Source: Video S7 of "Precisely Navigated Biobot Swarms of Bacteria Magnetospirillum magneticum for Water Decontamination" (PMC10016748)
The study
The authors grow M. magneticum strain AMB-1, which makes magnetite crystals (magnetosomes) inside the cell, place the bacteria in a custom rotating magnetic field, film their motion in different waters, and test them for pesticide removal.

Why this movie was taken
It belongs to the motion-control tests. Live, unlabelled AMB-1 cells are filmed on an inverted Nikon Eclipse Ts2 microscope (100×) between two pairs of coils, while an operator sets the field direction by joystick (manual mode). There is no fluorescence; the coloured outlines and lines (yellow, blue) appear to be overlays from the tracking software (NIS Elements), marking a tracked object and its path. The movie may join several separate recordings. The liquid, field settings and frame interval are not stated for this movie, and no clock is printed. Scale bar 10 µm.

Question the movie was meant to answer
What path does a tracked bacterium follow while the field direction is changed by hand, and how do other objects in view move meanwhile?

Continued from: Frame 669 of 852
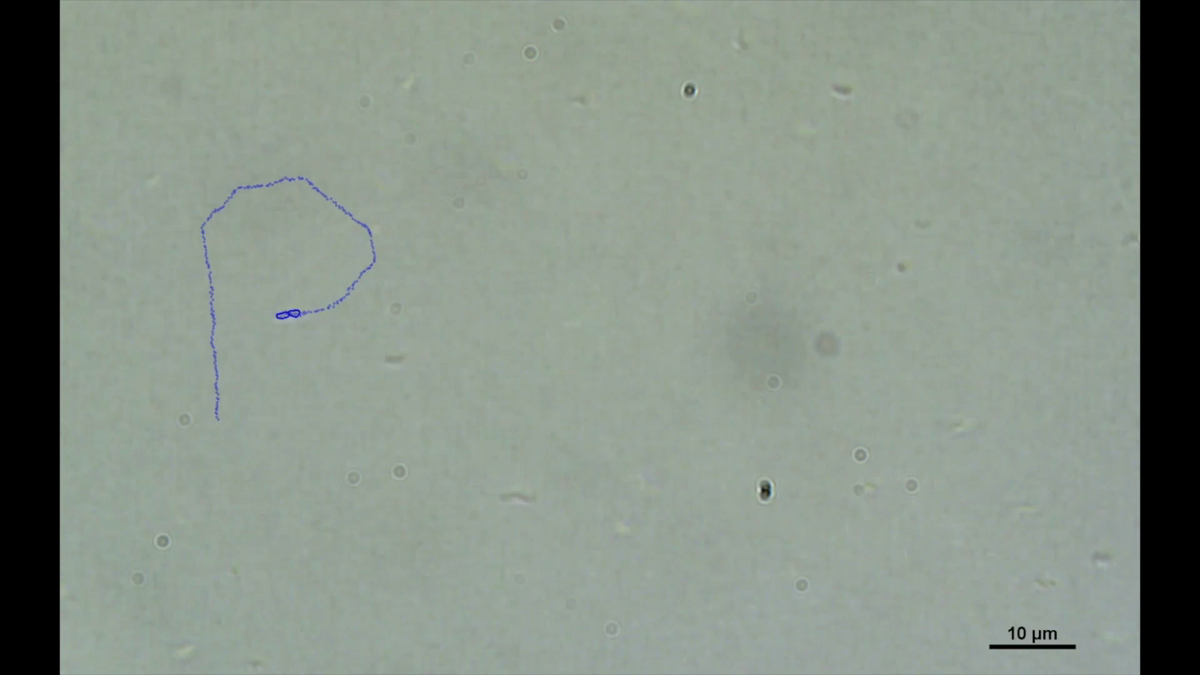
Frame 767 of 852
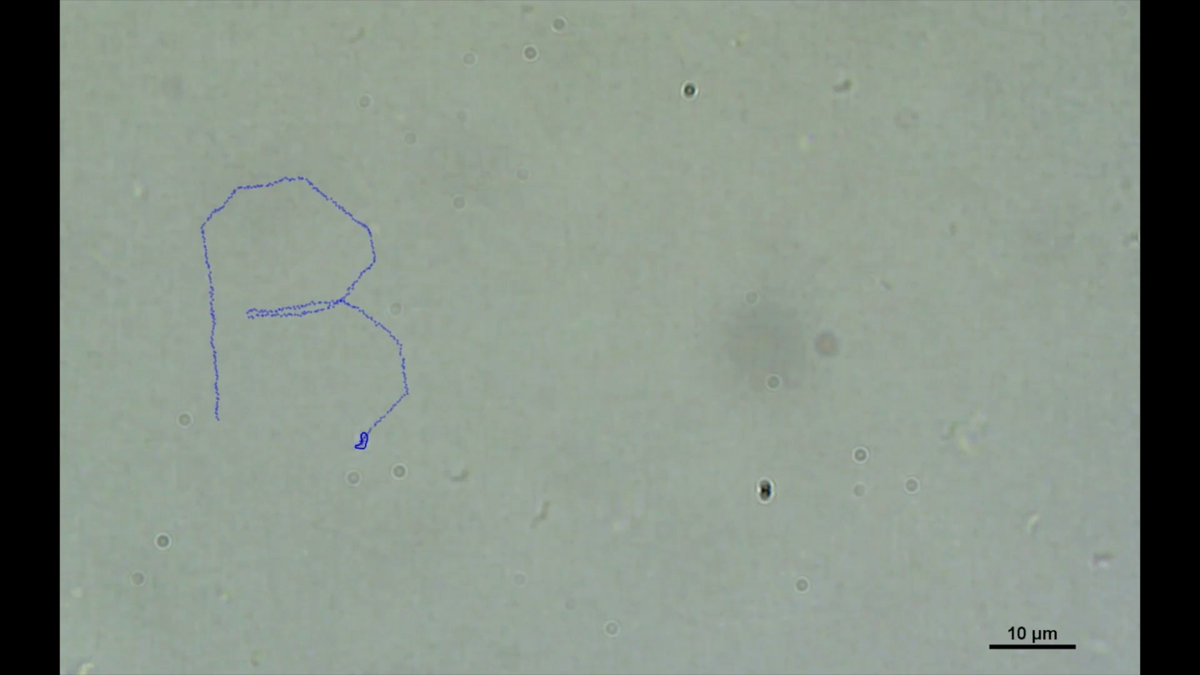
The tracked AMB-1 cell makes a tight hairpin turn, and the field probably commands it, because other cells turn too. The cell swims about 5 µm further, comes about, and returns roughly 11 µm on a line within about 1 µm of its outbound leg. The swimming neighbour doubles back over the same stretch. The larger, slow rod swings through the perpendicular between about frames 681 and 687 and settles back on its axis, as in a half-turn, then creeps the other way. The cell that swims opposite to the others also turns back, so it is still heading roughly opposite afterwards. A flipped field would rotate each magnetosome chain end for end while the same pole kept pushing. Simultaneous polar reversals are possible, but would not explain the slow rod's swing.

Three clockwise bends of about 45–50° follow, again shared by the neighbour and, with headings reversed, by the opposite swimmer. The tracked cell's pace rises from about 5.5 to about 7 µm per sixth of the interval, so thrust survives repeated re-aiming.

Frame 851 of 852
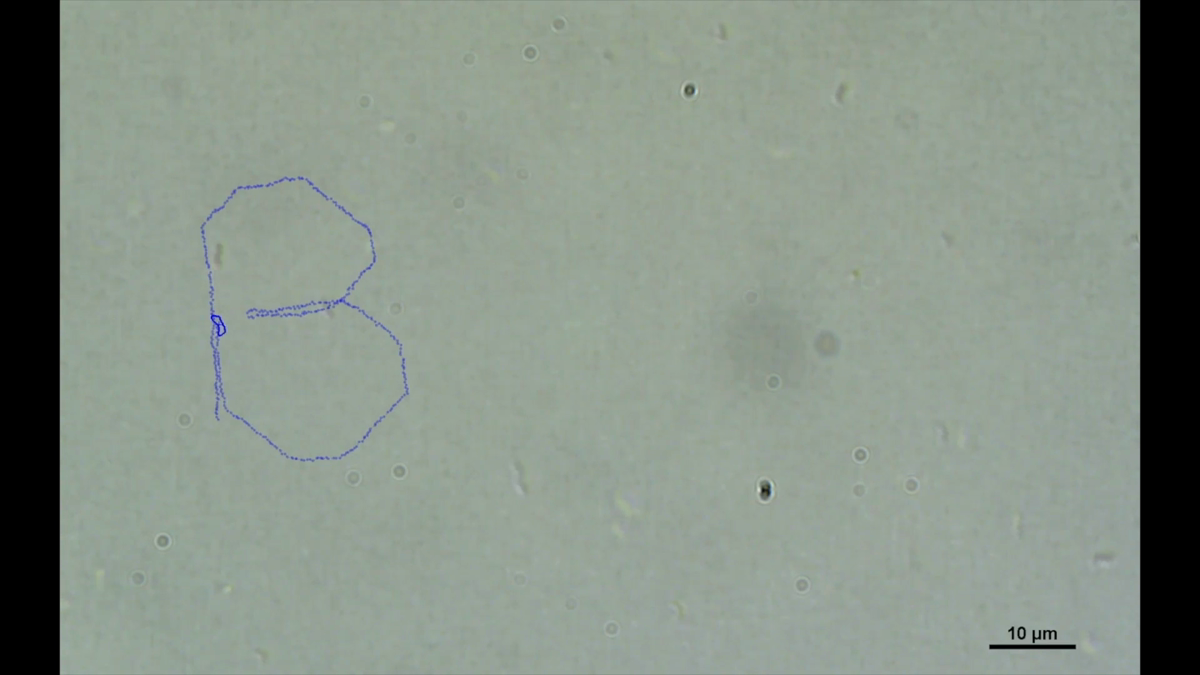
The tracked AMB-1 cell keeps swimming as its magnetic dipole is stepped through three more clockwise bends of about 45°, and its path closes into a B. It covers about 6 µm in each sixth of the interval, with no slowing at corners, so its flagella probably push steadily while torque on the magnetosome chain re-aims the body. Its last leg rejoins the starting stem within about 1 µm; any drift was either small or corrected by the operator.

The outline then freezes, but a rod emerges from its leading end and swims on along the stem at the same pace. It is almost certainly the tracked cell, so once more tracking stopped and swimming did not.

The swimming neighbour bends in parallel at about 5 µm per sixth, while the larger rod turns through the same axes but advances only about 5 µm in all, along the same headings. The axis is shared; thrust remains each cell's own. The three tracked paths now read M, T and B, matching the movie's own title card, which announces a letter trajectory.

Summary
Each AMB-1 cell carries a magnetic dipole, its magnetosome chain, and its own flagellar motors. The field probably turns the dipole and the stiff cell with it, while the flagella supply travel. The movie joins three recordings; with no clock, times are frame numbers.

In the first (77–291), the cell makes a U-turn with its neighbours before tracking starts, then draws an M of roughly 100 µm, losing pace clearly only at the middle corner. In the second (293–471), another cell swims about 37 µm, is turned back about 18 µm together with a pale neighbour, then turns roughly 90° to finish a T. In the third (473–851), a cell swims roughly 125 µm through straight legs, bends of about 45–50° and one hairpin, closing a B. A neighbour swims nearly the same route, a larger rod creeps through a miniature of it, and one small cell swims the same turns in the opposite direction. Outlines were empty or frozen at the ends of recordings while cells swam, so those pauses were tracking gaps, not resting cells.

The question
The movie answers the path question clearly: three tracked cells follow M (frame 291), T (471) and B (851), with straight runs joined by re-aiming in place or over a few micrometres. It also answers for other objects. In all three recordings nearby bodies change axis together, some swimming in parallel and others rotating nearly in place, including at each hairpin (near frames 105, 363 and 683). In the third, one swims in the opposite direction, which shared flow cannot explain. Control is not complete: in the first two recordings a few swimmers keep their own course and some rods stay oblique. The round rings recur across recordings and are probably optical specks. The field itself is not shown and there is no field-off control, so field causation is inferred.

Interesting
1. One cell in the B recording mirrored the tracked cell, turning in the same sense but heading roughly 180° away (about 473–780), at half the speed. Its leading pole probably has the opposite sense to its dipole. In a related magnetospirillum, cultures grown under uniform oxygen contain equal shares of both swimming polarities (PMC13154873). Sure of the opposite motion, moderately sure of the cause. Label one pole or the flagella, log the field, and count polarities under different oxygen conditions.

2. The hairpins were shared by neighbours, so most were probably commanded, and none of the three tracked cells showed a clear spontaneous reversal. In other AMB-1 work, 5% of cells in plain growth medium reversed while in view (PMC11293504). The operator may also have chosen persistent cells. Moderately sure; film many unselected cells with and without a field.

3. Cells sharing an axis travelled very unequally: the larger, wavy rod followed the tracked cell's headings at about a sixth of its speed. It may have weak or missing flagella, low motor energy, higher drag or surface contact. Sure of the difference, unsure of the cause. Compare flagellar staining, membrane potential and height above the glass, with non-flagellated mutants.

